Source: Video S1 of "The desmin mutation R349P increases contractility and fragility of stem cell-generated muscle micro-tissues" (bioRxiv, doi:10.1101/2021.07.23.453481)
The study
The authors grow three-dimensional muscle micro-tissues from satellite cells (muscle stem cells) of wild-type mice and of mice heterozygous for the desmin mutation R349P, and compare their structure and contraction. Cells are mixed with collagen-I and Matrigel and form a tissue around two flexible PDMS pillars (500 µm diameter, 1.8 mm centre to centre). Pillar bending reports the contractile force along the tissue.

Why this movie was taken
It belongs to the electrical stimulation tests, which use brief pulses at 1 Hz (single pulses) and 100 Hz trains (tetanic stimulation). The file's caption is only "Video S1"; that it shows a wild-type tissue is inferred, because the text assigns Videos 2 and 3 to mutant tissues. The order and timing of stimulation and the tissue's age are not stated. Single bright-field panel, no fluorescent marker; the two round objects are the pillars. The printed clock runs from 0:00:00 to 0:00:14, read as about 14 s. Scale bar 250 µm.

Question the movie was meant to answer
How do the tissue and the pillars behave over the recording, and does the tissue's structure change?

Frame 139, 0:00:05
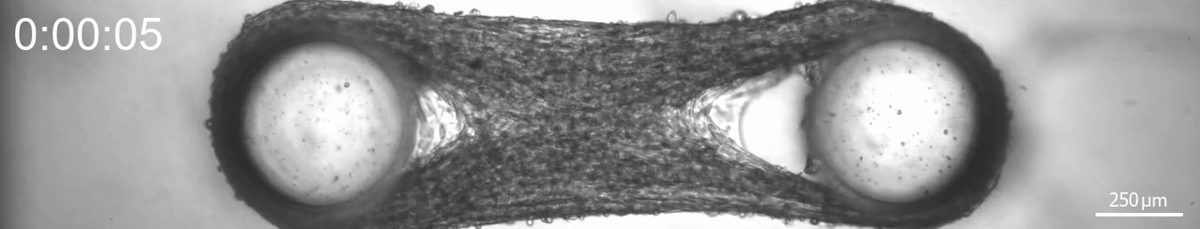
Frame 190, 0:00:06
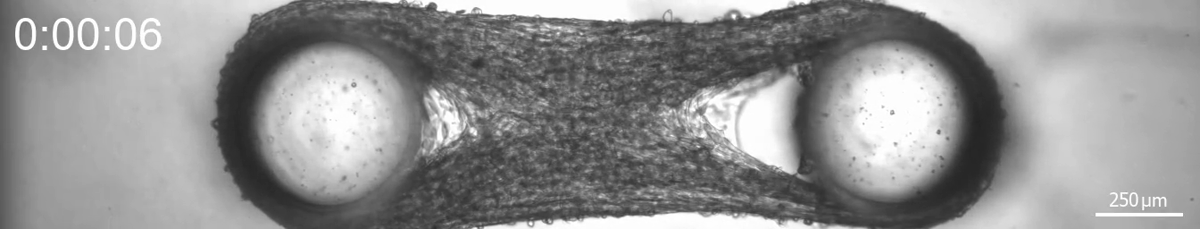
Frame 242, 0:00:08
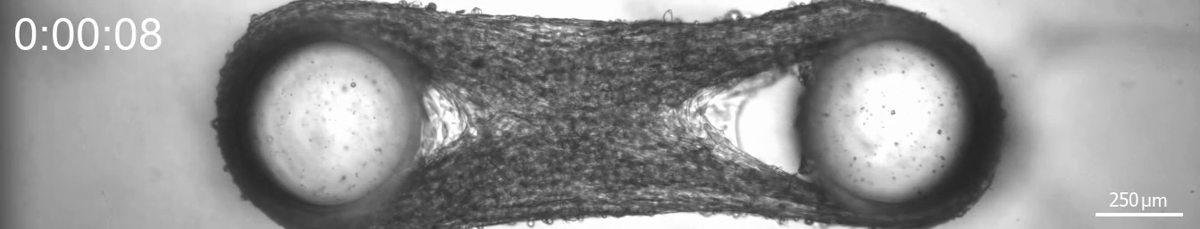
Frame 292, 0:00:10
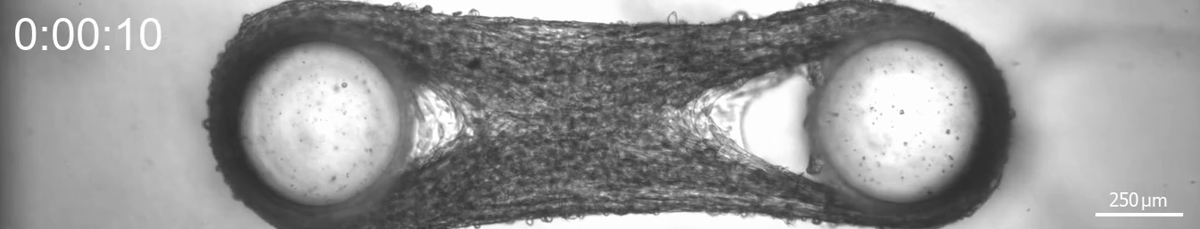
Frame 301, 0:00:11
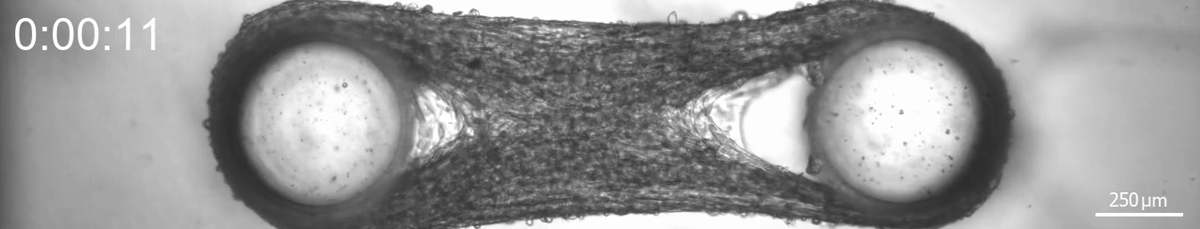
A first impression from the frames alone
Twitches fall by about a third after a tetanus that itself barely sags. Seen: the long contraction loses only about 3 of 43 µm per pillar over roughly five seconds. Once the tissue has settled, the following twitches are about 15-16 µm instead of about 25 µm, and their peaks do not recover over about 3 s. Established: in muscle, force at low stimulation frequency can be depressed while high-frequency force is largely kept, when less calcium is released per pulse or myofilament calcium sensitivity drops, because fused calcium sits near the plateau of the force-calcium curve. Inference: this tissue may show an early form of such low-frequency depression, with no sign of post-tetanic potentiation. If so, a single tetanus could bias any later twitch-based comparison with desmin-mutant tissue. A weaker stimulus after the train is not excluded.

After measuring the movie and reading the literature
Muscle twitches shrink briefly after a long contraction
After five seconds of sustained stimulation, one lab-grown wild-type mouse muscle gives four twitches that are about 40% smaller and about 40% briefer; the source paper already plots the drop and shows twitch force returning within five minutes.

What cannot be tested comes first. There is one wild-type movie with one train, no sham pause, no second tetanus, no stimulus log and no calcium record. The movie shows smaller twitches after a train; it does not show why.

The observation holds. The tissue twitches five times at 24.6-25.3 µm per pillar, holds a fused contraction for about 5 s that sags from 43.0 to 39.4 µm (8%), then gives four twitches of 13.0-15.5 µm. The settled fall is about 40%, more than the 'third' reported, although strain inside the tissue falls by only 33-36%, evenly in three bands. Peaks do not clearly recover over about 3 s. No tear or drift accounts for this.

The twitches also become briefer, which the first reader did not note. Half-height width is 320-334 ms in 5 of 5 twitches before and 181-217 ms in 4 of 4 after, on each pillar and under every baseline tried. A pre-train twitch shrunk to 0.6 on the post-train baseline still measures 333 ms. A weaker pulse that simply recruited fewer similar fibres is therefore less likely, though selective loss of slow myotubes is not excluded. A smaller or briefer calcium transient, lower calcium sensitivity, or phosphate-speeded cross-bridge detachment would fit, and cannot be told apart.

The testable mutant movie, S2, agrees: 6 of 6 later twitches are smaller and briefer, but they grow from 10 to 18.5 µm within seconds, the tetanus sags by a fifth, and the paper describes damage. S3 ruptures.

The source paper already reports the finding. Its text says twitch forces were lower immediately after tetanus in both tissue types and recovered in wild type within 5 min. The wild-type trace in Fig. 5A shows the same sequence as this movie, then recovered twitches.

The interpretation is only partly supported. Depressed twitches with little tetanic sag fit a calcium-limited twitch, and no potentiation is seen within 3 s. But recovery within minutes does not fit prolonged low-frequency force depression, and high-frequency force after the train was not tested. Bias of later comparisons is plausible for the first minutes only. Known adult cases bracket it: twitches that weaken and shorten with activity, and post-tetanic depression in soleus motor units of only about 1%. What is left as new is a measured shortening in two tissues, already visible in the published trace.

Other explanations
1. Weaker delivered pulse or fewer fibres recruited. For: stimulus not logged, no sham. Against: simple scaling leaves the width at 333 ms, whereas 181-217 ms is measured; even fall in all bands; Methods state a fixed 10 V/cm biphasic pulse. Selective loss of slow myotubes would escape this argument. About 15%.
2. Structural damage. For: in S2 the paper blames rupture for reduced force. Against: no rearrangement between rest frames; wild-type force recovers. About 3%.
3. Tracking, drift, baseline or frame-rate artefact. Against: left and right pillars agree, optical flow agrees in direction, synthetic control passes. About 2%.
4. Prolonged low-frequency depression as the right name. Against: recovery by 5 min; no second tetanus. A shared early mechanism is not excluded.

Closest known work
Source preprint 10.1101/2021.07.23.453481 (opened; nearest of all): same fall, same trace, recovery at 5 min. Left as new: only the measured shortening of the twitch.
PMC5358005 (opened, passages): contraction-induced reductions in twitch force and duration, attributed to phosphate. Same: smaller and briefer twitches after activity. Differs: unfused trains in adult mouse muscle and simulation.
PMC10847422 (opened, passages and table): post-tetanic twitch ratio in rat soleus slow motor units is 0.99 at 37 °C and 0.95 at 41 °C. Same phenomenon by name; far smaller than the 0.60 here; no narrowing found in the passages read.
PMC7749611 (opened, passages): prolonged low-frequency force depression in mouse fibres 30 min after many contractions. Differs: long-lasting, heavy protocol.
PMC11464147 (opened, passages): 10 min fatigue protocol in engineered human muscle; no post-tetanic twitch found.
PMC8160384, PMC5611669 (not opened, search abstracts): potentiation, the opposite effect.

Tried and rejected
Exponential twitch fits described the flat-topped pre-train twitches poorly (rms about 1 µm) and were replaced by direct widths. Background debris failed as a stage reference; near-zero rest-to-rest flow was used. Baseline shape, sampling phase and simple scaling were tested as causes of the narrowing and rejected. Patchy failure was rejected by strain bands. Soleus post-tetanic depression looked like a close match from the abstract but is only about 1% at 37 °C. Duplicate-like frames lie mostly on the plateau and at rest. Not possible: second tetanus, sham, calcium, stimulus log. Not done: digitising Fig. 5A.

